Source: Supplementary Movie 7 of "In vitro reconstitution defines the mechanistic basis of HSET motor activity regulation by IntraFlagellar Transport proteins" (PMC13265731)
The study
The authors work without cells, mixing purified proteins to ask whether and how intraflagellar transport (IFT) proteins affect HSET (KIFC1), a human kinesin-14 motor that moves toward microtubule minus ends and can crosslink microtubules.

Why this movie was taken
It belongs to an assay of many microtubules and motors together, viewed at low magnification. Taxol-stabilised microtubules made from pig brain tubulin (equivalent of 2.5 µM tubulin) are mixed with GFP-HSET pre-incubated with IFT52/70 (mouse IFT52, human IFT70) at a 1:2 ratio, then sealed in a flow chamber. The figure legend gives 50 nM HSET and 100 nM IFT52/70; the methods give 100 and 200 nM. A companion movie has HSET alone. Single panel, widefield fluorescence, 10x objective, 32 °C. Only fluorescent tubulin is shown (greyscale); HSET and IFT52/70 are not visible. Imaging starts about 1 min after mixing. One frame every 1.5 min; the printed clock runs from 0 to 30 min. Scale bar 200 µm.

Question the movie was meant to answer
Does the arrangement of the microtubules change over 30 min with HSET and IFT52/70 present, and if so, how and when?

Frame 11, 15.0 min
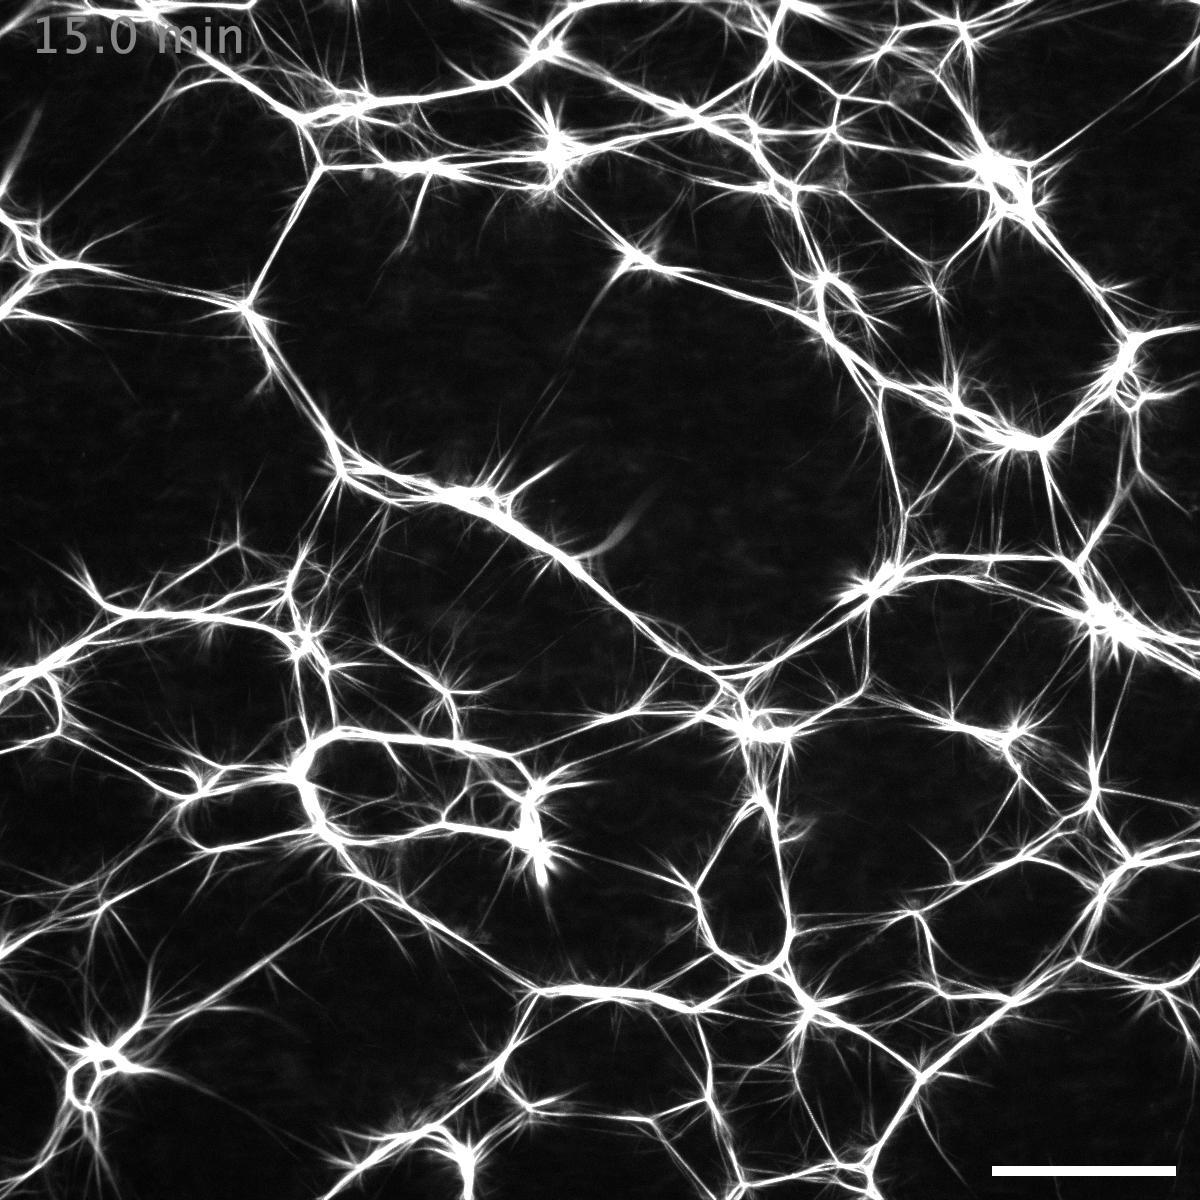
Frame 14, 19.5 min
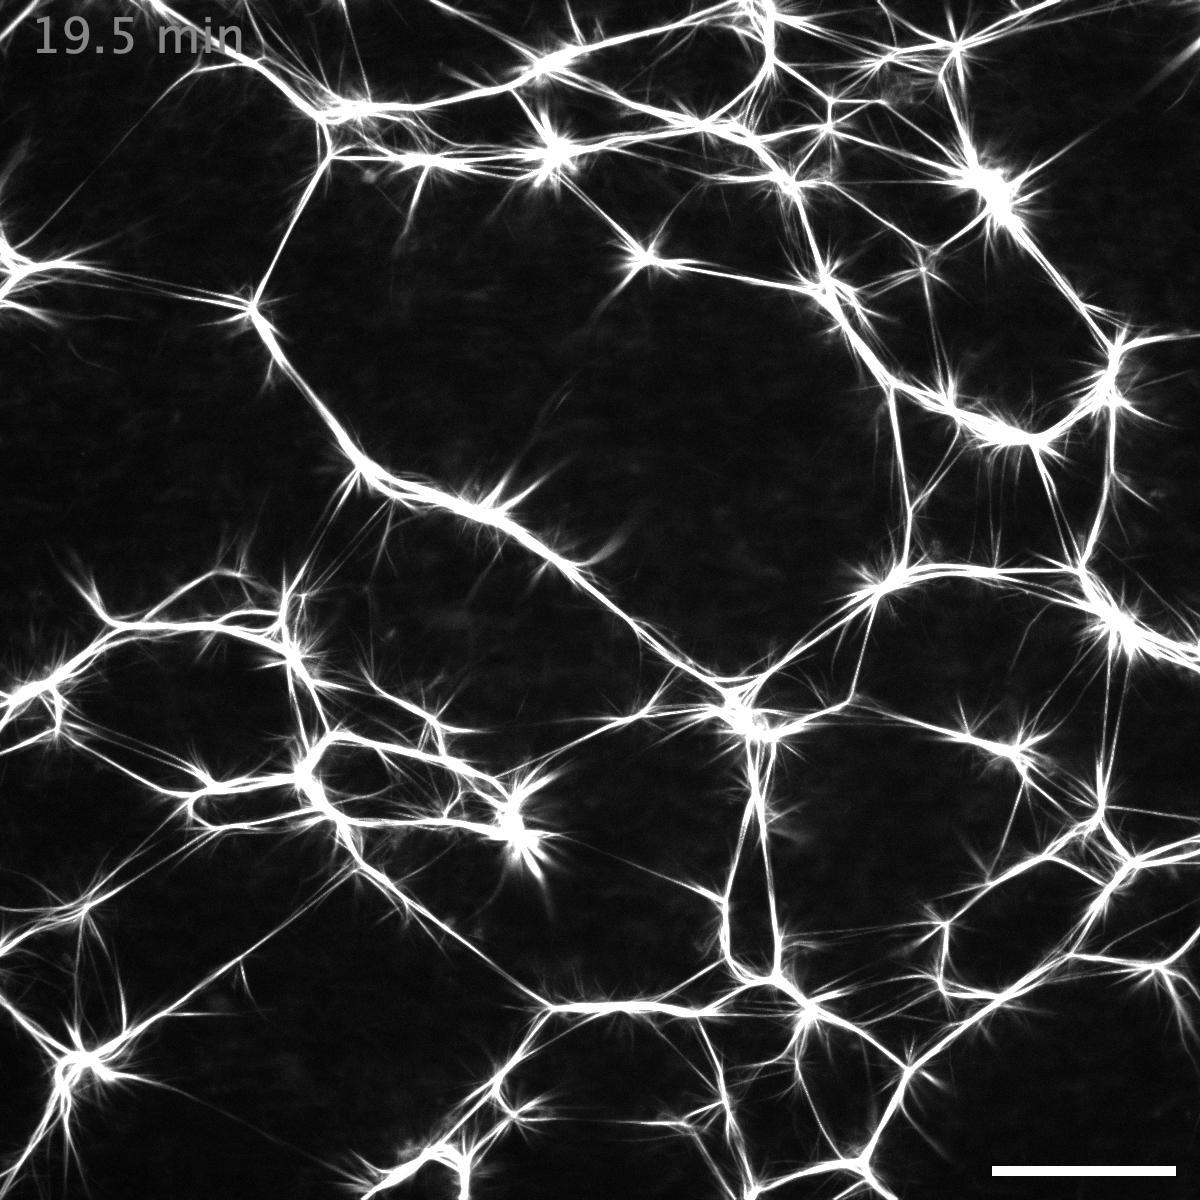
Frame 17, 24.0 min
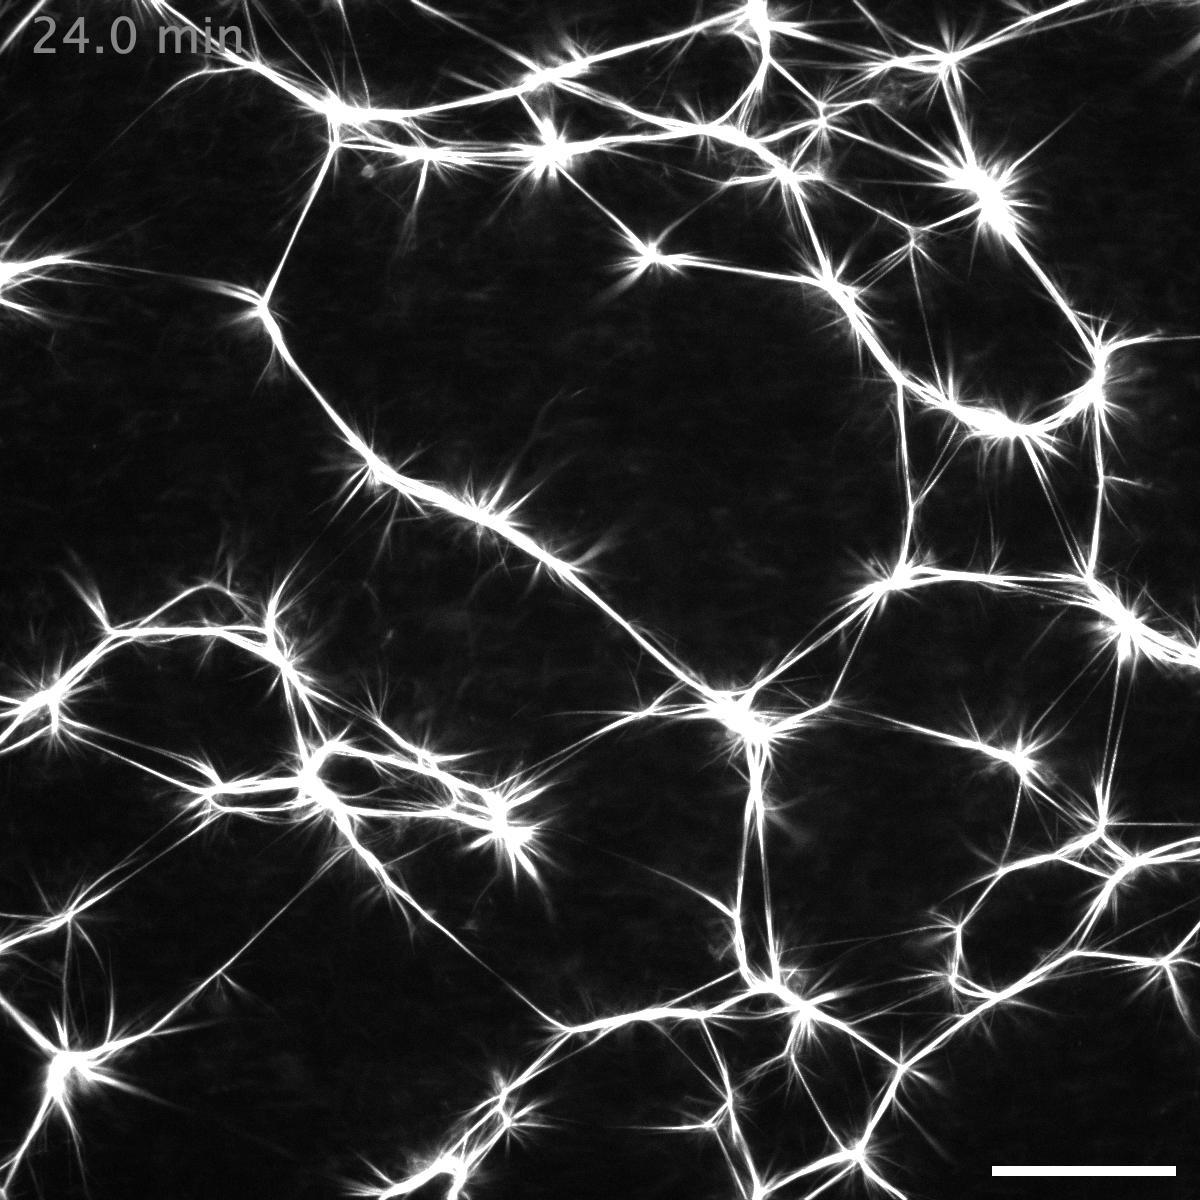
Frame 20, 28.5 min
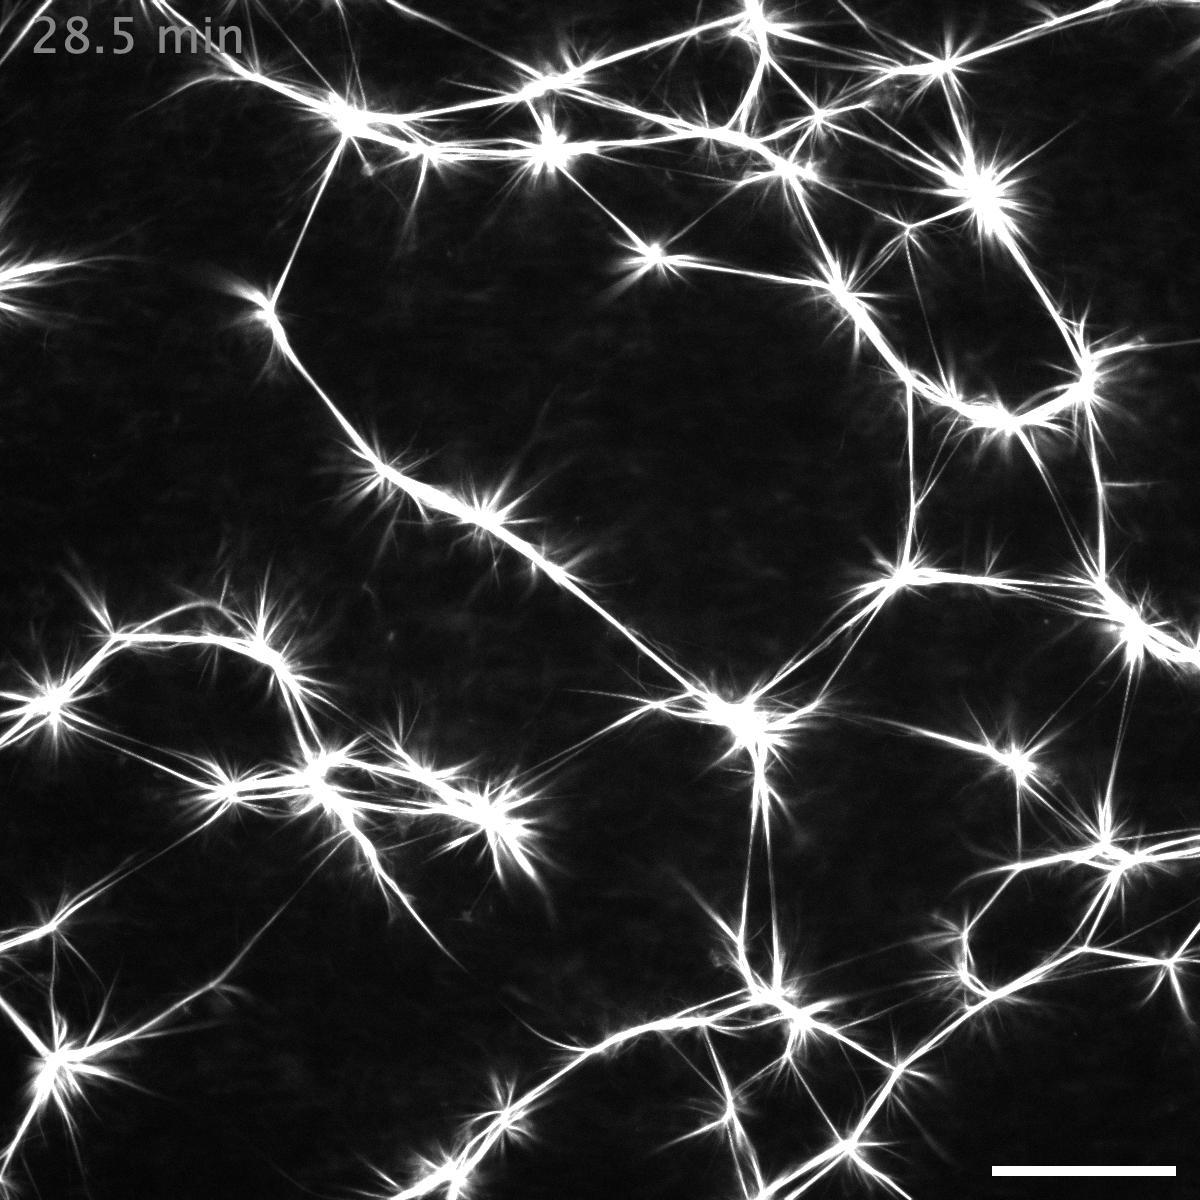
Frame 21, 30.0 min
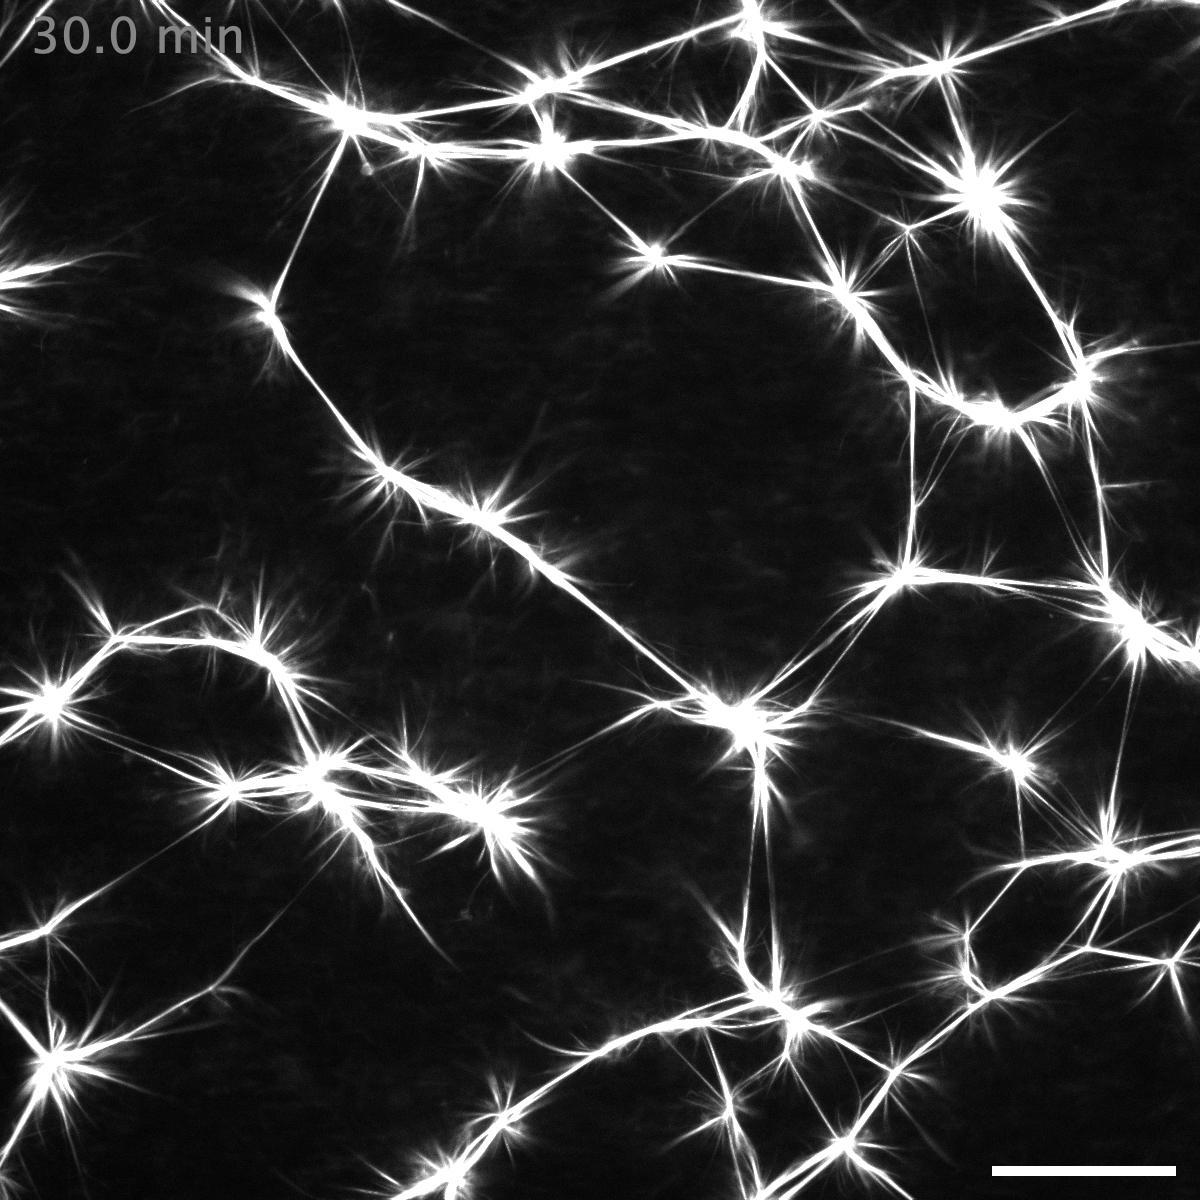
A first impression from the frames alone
Nodes seem to drain the cables that join them, so the 30 min web may be a transient on the way to separate asters. Frames: several links that are broad or multi-stranded at 15-16.5 min are narrow single lines by 28.5-30 min, while the nodes at their ends become broader, more saturated and more bristly. Three or four weaker links have already thinned and parted. Inference: HSET keeps carrying filaments out of the spans and into the nodes after the geometry looks settled, so the web would be a slowly failing intermediate and not a balanced endpoint. This qualifies the notes' description of a final web of thick cables. Zipping could also narrow a span without removing polymer, and saturation prevents a reading by eye.

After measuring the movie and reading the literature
Some long cables thin while nodes brighten
In a test-tube web of microtubules and motors, several cables lose material while the star-shaped knots brighten, but about as many cables thicken as thin, and the authors already describe the web as turning into stars.

The general test went against the strong form of the claim. Of 47 links followed from 21 to 30 min, 19 lost and 16 gained mid-span signal, with a median change of 1.00. Nodes do not drain cables across the board. Whether filaments travel from cable to node cannot be tested here: only bulk tubulin is visible, the movie is clipped and no filament is tracked.

What the first reader saw is nevertheless present. All six hand-picked links I measured dim in signal summed across the cable, one with partial recovery, so tighter packing alone cannot account for them. Field brightness is steady, so bleaching cannot either. The vertical link is the clearest case: at nearly constant length its middle dims, one end brightens and its total is unchanged. The upper cable dims in the middle without a clear gain at its ends. Nodes brighten in 25 of 32 cases, by a modest 1.1-1.2 fold that clipping underestimates.

Longer cables looked more prone to thinning: 15 of 28 fall and 5 rise, against 4 falling and 11 rising of 19 short ones. Resampling by node, because links share nodes, gives intervals that include no effect, so I treat this as a suggestion. Only 10 of 28 long links show middle down with ends up. Among 11 long links of steady length, 8 dim and 1 brightens, but their ends do not gain. Stretch explains part, notably the left-gap link, but not these.

The web is still changing at the end of this movie. Closed cells drop from 58 to 37, with the same direction at two other thresholds, and the largest connected piece falls in one or two steps to about half of the network, while contrast is flat. Cells lost by closing and by parting were not separated. A connected piece survives at 30 min; separate asters are extrapolation.

With HSET alone, net thinning of long links does not repeat: 13 of 38 fall and 16 rise. With one field per condition, nothing follows about IFT52/70.

The authors already say the contractile network evolves towards asters, and Fig. 5d shows motors at aster centres beside thin links; Supplementary Fig. 3 adds only controls. HSET networks resolving into separated asters are known (PMC9388136). What is left is small: in one field, connections keep being lost after the contrast measure that the authors read as steady state has levelled. More fields, unclipped data and speckled filaments over 1-2 h would decide it.

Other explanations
1. Stretching at constant mass as main cause (about 25%). For: left-gap link lengthens 38% while signal times length falls 8%; anticorrelation -0.61 in the first census. Against: the vertical link thins at constant length; 8 of 11 fixed-length long links fall; mid-span signal times length in long links falls to 0.85; fitted slope near 0, not -1.

2. Strands rerouting, merging or leaving the measuring window (about 12%). For: junctions merge; the two strands below the junction behave differently; fixed-length links fall without end gain. Against: single-stranded links also dim.

3. Tighter packing only (about 5%). For: upper cable halves in width. Against: width-integrated signal falls by a third.

4. Bleaching, focus or display scaling (about 3%). Against: flat mean and background; links rise and fall together in one frame.

5. Balanced endpoint: contrast plateaus, which the paper calls a steady state; cells and connectivity still fall in this field. Undecidable beyond 30 min.

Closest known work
- PMC9388136 (opened), nearest for the endpoint: HSET alone contracts docetaxel-nucleated networks into separated asters with HSET at the centre; touching asters fuse. Differs: growing microtubules, higher tubulin, no IFT52/70. Left as new: only a per-cable account in one field, statistically inconclusive.
- PMC13265731 (source; opened): same field, same direction; no per-cable or connectivity measure found.
- PMC6198040 (opened): HSET makes asters or contractile networks; simulations. No span thinning in passages read.
- PMC6037785 (opened): HSET with preformed GMPCPP microtubules bundles to steady state in about 20 min without asters; clustered HSET makes asters.
- PMC9835929 (opened): kinesin-4 networks rupture ('self-tearing') into finite structures; different motor and geometry.
- PMC10014072 (opened): a network between asters contracts and pulls them together; opposite outcome.
- PMC4764591 (search result only): bulk contraction of stabilised microtubules by dynein; not opened.

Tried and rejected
- General draining: rejected (19 fall, 16 rise of 47).
- Length dependence as a finding: withdrawn. Cut-offs 100-180 px keep the direction, but node-resampled intervals for the difference reach or include no effect at all five (closest at 120 px, 0.47-1.00); a fixed 30 px window gives 0.92 long, 1.12 short at 140 px. Short-link gains may be partly aster skirts entering the window.
- First straight-line census: 15 fall, 12 rise of 30 from frame 11; links chosen at frame 21 rise 1.52x, biased to survivors.
- From frame 12, all 48 links: 16 fall, 22 rise.
- Constant-mass stretch law: slope about 0.1.
- Unsaturated subset: 6 of 9 fall, p=0.13.
- Node thresholds 60-85 gave identical results, so no independent check. A check gave no output; rerun as a check.
- Whole-span totals where an end node merges: discarded.

